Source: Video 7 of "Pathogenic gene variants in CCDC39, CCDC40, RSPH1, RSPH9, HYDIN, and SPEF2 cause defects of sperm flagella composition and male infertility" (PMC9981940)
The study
The authors examine sperm and airway cells from men carrying variants in genes for parts of the axoneme (the microtubule core shared by motile cilia and sperm flagella): the axonemal ruler, the radial spoke head and the central pair apparatus. They use semen analysis, high-speed video, immunofluorescence and electron microscopy.

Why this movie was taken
It is the high-speed video record of sperm from one man (OP-3022) with a homozygous stop variant in HYDIN (p.Ser2047*), which encodes a protein of the central pair apparatus. Live human sperm in 10 µL of liquefied ejaculate were filmed at 37 °C with a ×20 or ×40 objective. This is a single-panel, greyscale transmitted-light view with no fluorescent marker. No clock or scale bar is printed; the frame interval and scale are not given.

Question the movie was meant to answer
Do sperm from this man move, and if so, how do their flagella beat and do the cells travel?

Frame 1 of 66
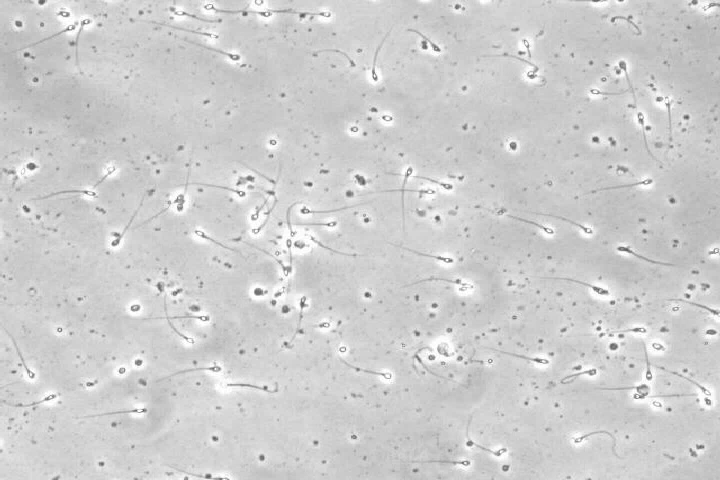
These are live human sperm in liquefied semen, each with an oval head carrying the paternal DNA, a midpiece packed with mitochondria, and a long flagellum. In a normal flagellum, dynein motors use ATP to slide the nine outer microtubule doublets past one another. Radial spokes and the central pair are thought to control which dyneins act when, so that sliding becomes a bend travelling from neck to tip and pushes the cell forward. HYDIN belongs to a projection on one central microtubule, so its loss should spare the motors but disturb their coordination. The movie tests whether such flagella still beat, and whether any beat produces travel.

At this moment the sperm have built flagella: most heads trail a thin tail many head-lengths long, so tail assembly has not broadly failed. Most tails lie straight or in one shallow arc rather than the S-shaped wave of a vigorous beat, and a few are hooked or looped. That fits stiff or weakly beating flagella, but one frame cannot separate paralysis from a pause. Many heads point the same way, probably because fluid drift aligned them. Some ovals show no tail, either because it is lost or because it lies out of focus, and round cells and debris lie among the sperm.

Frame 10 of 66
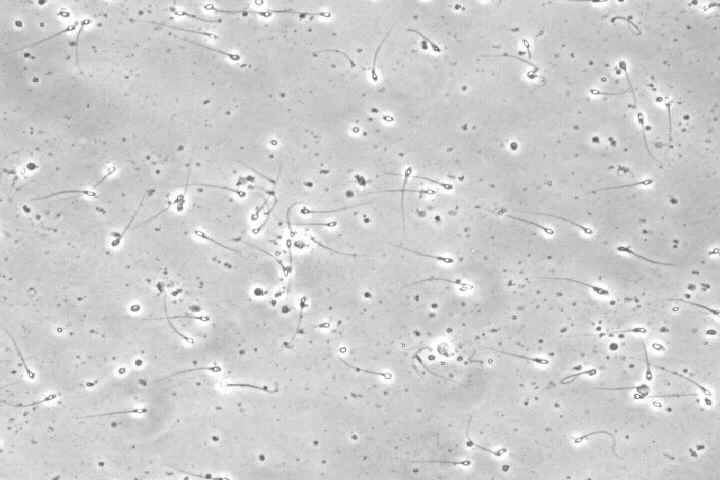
The flagella show no beat over these nine frames: each tail keeps the arc, hook or loop it had at the start, no bend travels from neck to tip, and no head advances or yaws from side to side. Strongly curved tails neither straighten nor deepen their curve, so whatever holds those bends is static over this interval. A few tailless ovals shift by a fraction of a head length while nearby sperm stay put, which is probably fluid drift acting on loosely suspended bodies rather than swimming.

This strengthens the reading of stiff or immotile flagella, and would fit dyneins that cannot produce coordinated sliding without a complete central pair. Dead cells would look the same, and no viability marker is present. Because the frame interval is unknown, the stretch may also be too short to catch a slow or intermittent beat. Normal human sperm beat roughly 10 to 20 times a second.

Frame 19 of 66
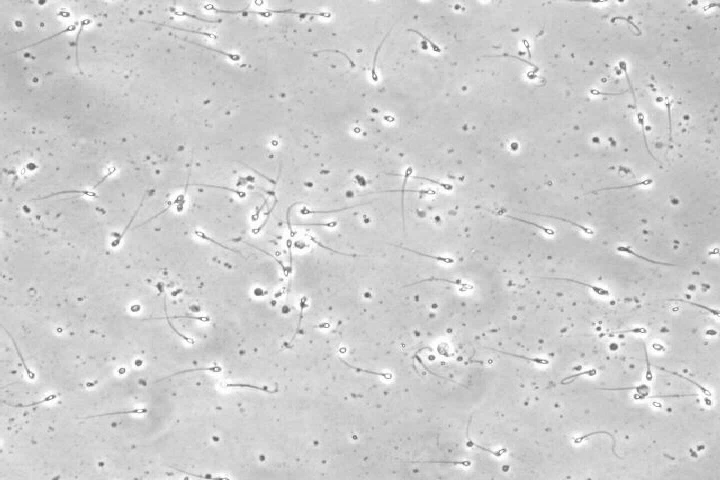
The flagella remain still: every tail I can follow keeps its shape, including the hooked ones and the long, crossed ones among the clustered sperm near the middle, and no head advances or rocks. A few tailless ovals creep slightly further in the same direction as one another while neighbouring sperm stay put, as passive drift would carry them.

The sperm that resist this drift are probably resting on or stuck to the glass. Sticking alone would not explain the stillness, because a tethered sperm with a working axoneme usually keeps lashing its free tail. Nor is a fast beat likely to be hidden between frames, since cells beating out of step would be caught in different shapes. The fault therefore probably lies in the flagella, either dyneins not producing coordinated sliding without HYDIN or cells that are dead or short of ATP. A slow or occasional twitch remains possible.

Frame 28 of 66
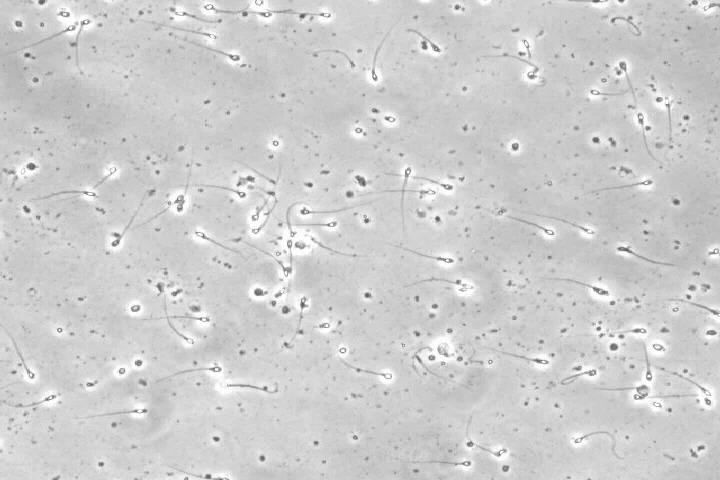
The flagella still do not beat. Straight, arced and hooked tails all keep their shapes, including the crossed pair near the centre whose tails lie free of other cells. Loose ovals edge along by about a sixth of a head length, and two parallel sperm beside a clump of debris slip about a tenth of a head length the same way with their tails unchanged, so drift and not swimming moves them. One loose oval now shows a short dark stub behind it, probably its neck or the start of a tail running out of focus, so it may not be tailless.

The lasting shapes say something about tail mechanics. Human sperm tails are stiffened by outer dense fibres and a fibrous sheath around the axoneme, so an unpowered tail can hold its form in weak flow. Bound dyneins that are not cycling could add stiffness, though the movie cannot show that.

In airway cells lacking HYDIN, reported cilia range from stiff, weakly bending or circling beats (PMC11369241) to almost static ones in patients with a homozygous stop variant (PMC11601013), and most sperm tails of an earlier patient were immotile (PMC9889981). Still sperm are therefore within what HYDIN loss can produce. Cell death or ATP shortage remains an alternative.

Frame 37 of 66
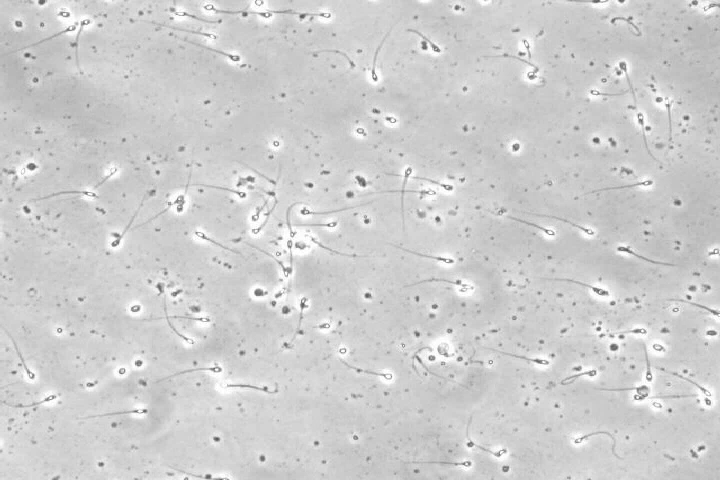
The sperm still generate no visible beat. Straight, arced and hooked tails hold their shapes through these nine frames, and no head swings or moves ahead of the drift. Two neighbouring loose ovals above the central cluster, one of them with the dark stub behind it, edge along together by about a fifth of a head length, as the same drift would carry them.

The failure is shared by every sperm I can follow, whatever its tail shape or contact with neighbours. In a typical fertile ejaculate at least about 40% of sperm move, so a field this full would be expected to hold many beating tails. Such uniformity fits an inherited fault: in a homozygous man every sperm is built by germ cells lacking normal HYDIN. It does not prove it, since widespread death or ATP loss in the sample would also stop every cell. If the stillness is lasting, these sperm could not swim to an egg, whatever the state of the DNA in their heads.

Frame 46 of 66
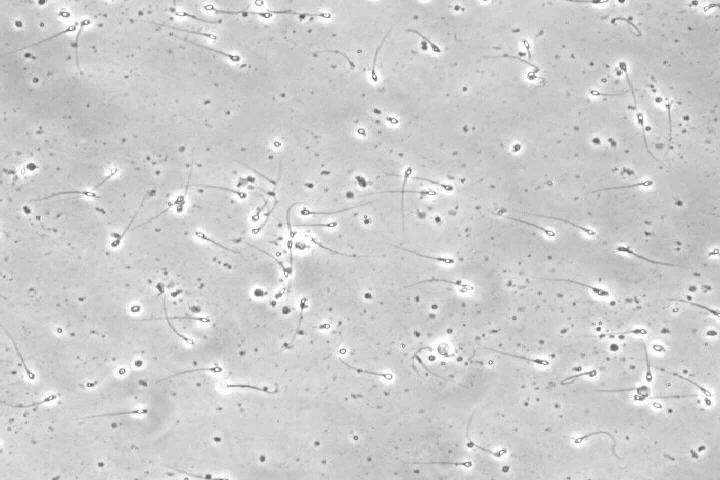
The sperm remain without a beat. Straight and arced tails hold their lines, and the hairpin-bent tail among the lower sperm neither opens nor tightens. Loose bodies drift on by about a sixth of a head length, and a dark round one turns as it goes so that a pointed end comes into view, a passive tumble in the fluid. Of the two parallel sperm beside the debris, one slips about a tenth of a head length with its arced tail unchanged. The faint far ends of a few tails vary slightly in visibility, so a tiny tip twitch cannot be excluded, but no bend spreads from them along the tail.

The hairpin tail is a reminder that shape and motility are separate clues. Such a bend could come from faulty tail assembly, and another man with HYDIN variants had about half of his sperm tails coiled (PMC9889981), or from osmotic swelling, which can fold or coil a human sperm tail. The straighter tails are the more telling ones: they look well built yet stay still, which fits a fault in driving or coordinating the axoneme rather than in growing it. Cell death or ATP loss would look the same.

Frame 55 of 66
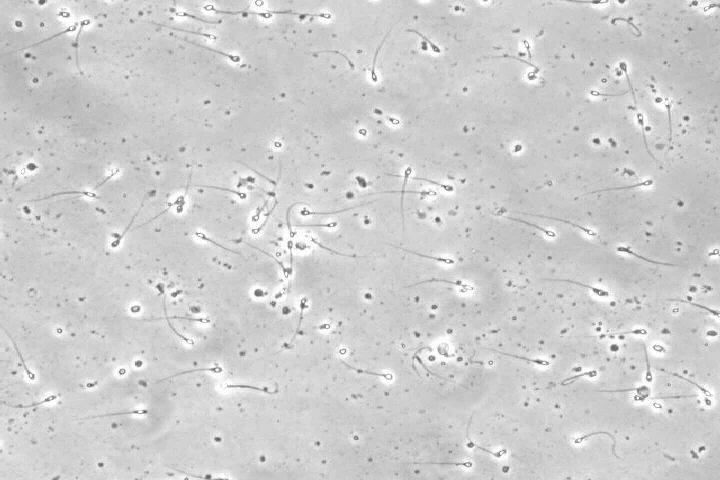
The sperm still produce no beat. Straight, arced and hairpin tails hold their shapes through these frames, including the free tails around the central cluster, and no head rocks or moves ahead of the drift. The two loose ovals above that cluster move on together by about a sixth of a head length, at the same slow creep as before, and the one with the dark stub swings slowly round as it goes, as a free body turns in flow.

That steady creep is a useful internal control. It shows that time is passing and that the fluid can carry and turn unattached bodies, so the stillness of the flagella is not a stalled recording. Because the frame interval is unknown, the drift cannot say how many normal beat cycles would fit into the clip.

The movie therefore keeps supporting flagella that do not turn dynein activity into bending, as loss of HYDIN could cause. A viability stain would show whether these cells are alive, and supplying ATP to membrane-stripped sperm would test whether the axoneme itself can beat.

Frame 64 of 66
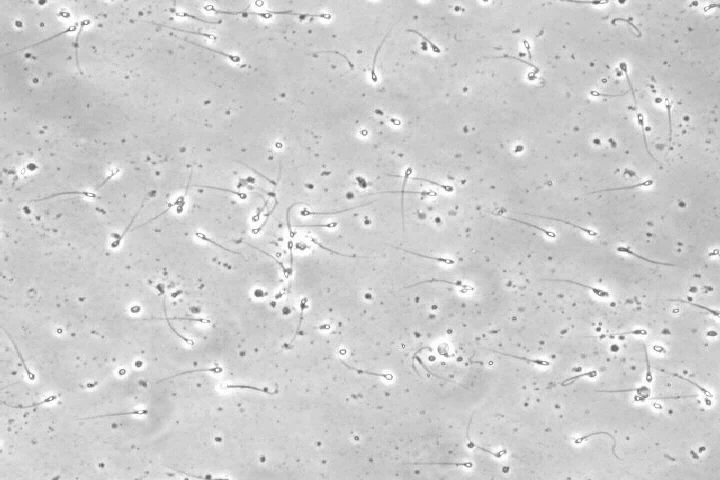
The sperm end the clip as they began it, with no visible beat and no swimming. Straight, arced and hairpin tails hold their shapes, and the loose ovals above the central cluster creep on by about a sixth of a head length in the same drift. For the movie's question, no flagellum I could follow beat, down to sideways movements of about a twentieth of a head length, and no cell travelled under its own power.

The variant makes this plausible. HYDIN is about 5,100 amino acids long, so a stop at position 2047 would remove more than half of it, if the shortened message is translated at all. The central-pair projection would then probably be incomplete, leaving dyneins without the cues that switch sliding between sides of the axoneme. That link remains an inference, because this clip has no viability test and its real duration is unknown. If the cells are alive, injecting a sperm directly into an egg could bypass the swimming defect, and such injection gave a clinical pregnancy for another man with HYDIN variants (PMC9889981).

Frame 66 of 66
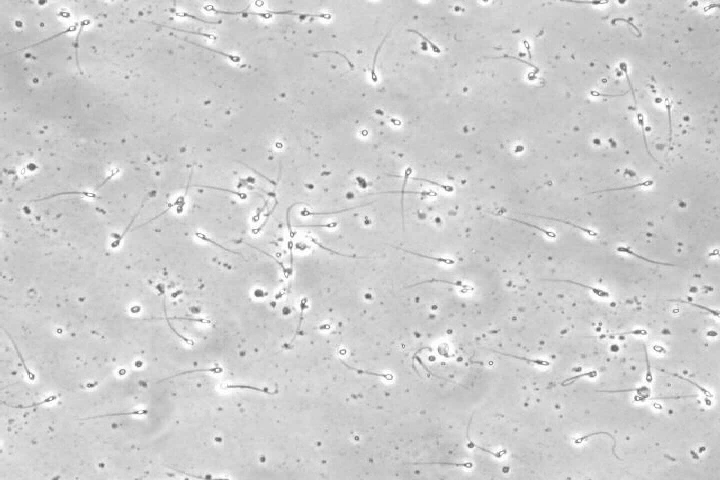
The sperm stay still through the last frames: no tail bends, no head advances, and the straight, arced and hairpin tails keep their shapes. The free tails around the central cluster match even between consecutive frames, which again leaves no sign of a small or rapid beat. The drift of loose bodies is too small to make out over so short a stretch.

The clip therefore ends with flagella that were built but generate no visible bending, in line with dyneins left uncoordinated by an incomplete central pair. It cannot show that the central pair is defective. In other work on HYDIN-deficient airway cilia, loss of its neighbour SPEF2 from the axoneme has served as a marker, so staining these sperm for SPEF2 alongside a viability test could help separate a HYDIN fault from cell death.

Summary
A sperm flagellum bends when dyneins slide the outer microtubule doublets past one another. The radial spokes and central pair are thought to decide which dyneins act when, so that bends travel from neck to tip and push the cell. HYDIN belongs to a central-pair projection.

At frame 1 most sperm carry long tails in straight, arced, hooked or hairpin shapes, so the germ cells had built flagella. From frame 1 to frame 66 no tail I could follow beats or takes up a new bend, down to sideways movements of about a twentieth of a head length. Loose ovals creep steadily, in all by about one head length, and some loose bodies turn as they go. A few tailed sperm shift by up to about 0.4 of a head length with their tail shapes kept; part of this is a smaller shift shared by the whole field, and fluid probably carries them the rest of the way. The frame interval is unknown, so none of this can be given in seconds.

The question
The sperm do not visibly beat, and none travels under its own power, so there is no beat pattern to describe. Frames 1, 19, 37, 55 and 66 show the same tail shapes throughout, and the only displacement is passive drift. In another recording from the same study, also 66 frames long, many sperm swim several head lengths and their tails change shape from one frame to the next; if the two share a frame interval, which is not stated, this clip was long enough to catch an ordinary beat. The movie answers clearly for the recorded stretch and only partly for the man's sperm in general: rare or slow twitches could be missed, as could tiny movements at faint tail tips. It does not show why the sperm are still. An incomplete central pair without HYDIN is plausible, and most sperm tails of an earlier man with HYDIN variants were immotile (PMC9889981), but dead or ATP-starved cells would look the same, and there is no viability marker here.

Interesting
First, about two thirds of the sperm whose direction I could trace (33 of 48) point their heads within 45 degrees of the way the loose bodies drift. Sperm held by the head should instead trail their tails downstream, so the alignment may record an earlier flow during loading, or attachment along the tail. The alignment is fairly sure, its cause is not; imposing a known flow and reversing it would test this.

Second, a few tailed sperm appear to drift without changing shape. If they are truly loose, attachment to glass cannot explain their lack of beating. I am moderately sure, as the shifts are small; tracking in a non-stick chamber with viability dye would test it.

Third, ovals with no visible tail lie among sperm with hooked and hairpin tails. They could be detached heads, suggesting a fragile neck, or other cells, or sperm whose tails run out of focus; one drifting oval shows a dark stub behind it and turns as it goes, which favours a neck or tail in that case. The bent tails could reflect assembly faults or osmotic swelling. I am unsure. DNA and acrosome staining, focus stacks and electron microscopy, with osmolarity controlled, would separate these.

